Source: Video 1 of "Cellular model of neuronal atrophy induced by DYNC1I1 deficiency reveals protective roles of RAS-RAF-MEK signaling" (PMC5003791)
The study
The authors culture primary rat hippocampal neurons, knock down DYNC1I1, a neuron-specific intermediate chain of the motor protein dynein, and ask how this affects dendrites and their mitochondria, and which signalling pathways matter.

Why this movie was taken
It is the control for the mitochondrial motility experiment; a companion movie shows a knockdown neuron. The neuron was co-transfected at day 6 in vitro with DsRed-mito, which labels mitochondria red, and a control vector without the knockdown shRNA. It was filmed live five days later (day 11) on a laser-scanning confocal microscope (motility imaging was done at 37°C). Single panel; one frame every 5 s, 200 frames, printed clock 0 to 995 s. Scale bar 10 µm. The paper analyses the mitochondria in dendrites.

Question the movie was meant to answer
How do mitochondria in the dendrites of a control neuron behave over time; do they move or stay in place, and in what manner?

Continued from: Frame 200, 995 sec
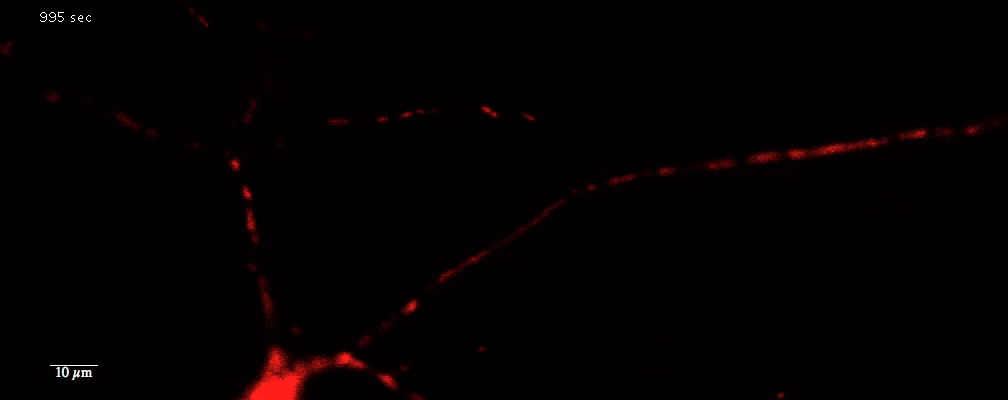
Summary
This neuron distributes mitochondria by balancing anchoring against intermittent transport. From other work, kinesins and dynein pull mitochondria along microtubules, and the mixed microtubules of mammalian dendrites, about half in each orientation, let either motor work in both directions (PMC5746200). DsRed-mito shows single-file mitochondria that mostly hold position over 995 s, especially the larger rods of the dendrite rising from the soma. Small ones stop and start. The clearest traveller starts beside that dendrite at 30 s, follows the thin upper neurite past several residents, and reaches a bright resident by 475 s: about 53 µm at a net 0.12 µm/s, if it is one organelle throughout. One, probably the same, emerges there by 635 s, stalls and returns after 970 s. In the longest process, runs of 10 to 20 µm go outward (80–110, 355–410, 630–670 s) and inward (500–545, 835–930 s). One faint mitochondrion runs outward, parks at 270 s and runs back after 315 s. A gap beyond the bend repeatedly narrows and reopens.

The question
The movie answers this well for one neuron, less so for dendrites specifically and for mechanism. Most mitochondria stay in place; a minority move in either direction, pause, reverse and pass or meet residents, a saltatory pattern. The frames at 0, 335, 710 and 995 s show the stable rods of the rising dendrite beside a rearranging longest process; 30–475 s shows the long journey with its pauses, 250–335 s a run, stop and reversal, and 635–995 s the return. For comparison, another study found 25–30% of mitochondria mobile in cultured hippocampal dendrites, averaging 0.43 to 0.61 µm/s, with about a tenth of movers reversing (PMC5400476). The thin neurite may be axonal, and overlapping organelles and the lack of a motor label leave the mobile fraction, the motors and true fusion unresolved. In the companion knockdown movie, the mitochondria of the main dendrite almost all hold position, consistent with a need for dynein, but that is one neuron filmed at lower magnification.

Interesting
1. Mitochondria move at very different speeds in the same process: small bright ones at 0.15 to 0.3 µm/s, a few faint ones near 0.4 µm/s or above, and longer rods or streaks near 0.05 µm/s. The slow rod of 300–410 s moves mainly as a whole, so drag from size or opposing motors may matter more than stretching from a fixed anchor. The speed difference is fairly sure, the cause is not. Faster super-resolution imaging, with syntaphilin or Miro perturbed, could test it.

2. The longest process exchanges mitochondria around its bend while the rods of the rising dendrite stay docked, although faint pieces cross its gaps (340–385 s) and enter its base (485–520 s). Neurites of one cell may differ in anchoring, activity or identity. The contrast is clear, but only in this neuron. MAP2 and ankyrin-G staining after filming, with calcium imaging and kymographs of many cells, would help.

3. Mitochondria in the rising dendrite look shorter and dimmer by 710–995 s, and one rod end parts from about 665 s. Fission or light stress could shorten them, but overall signal falls by about a fifth, so bleaching or focus drift could make rods look fragmented, and confidence is low. Z-stacks, lower light doses, photoactivatable matrix GFP and Drp1 inhibition would separate these.

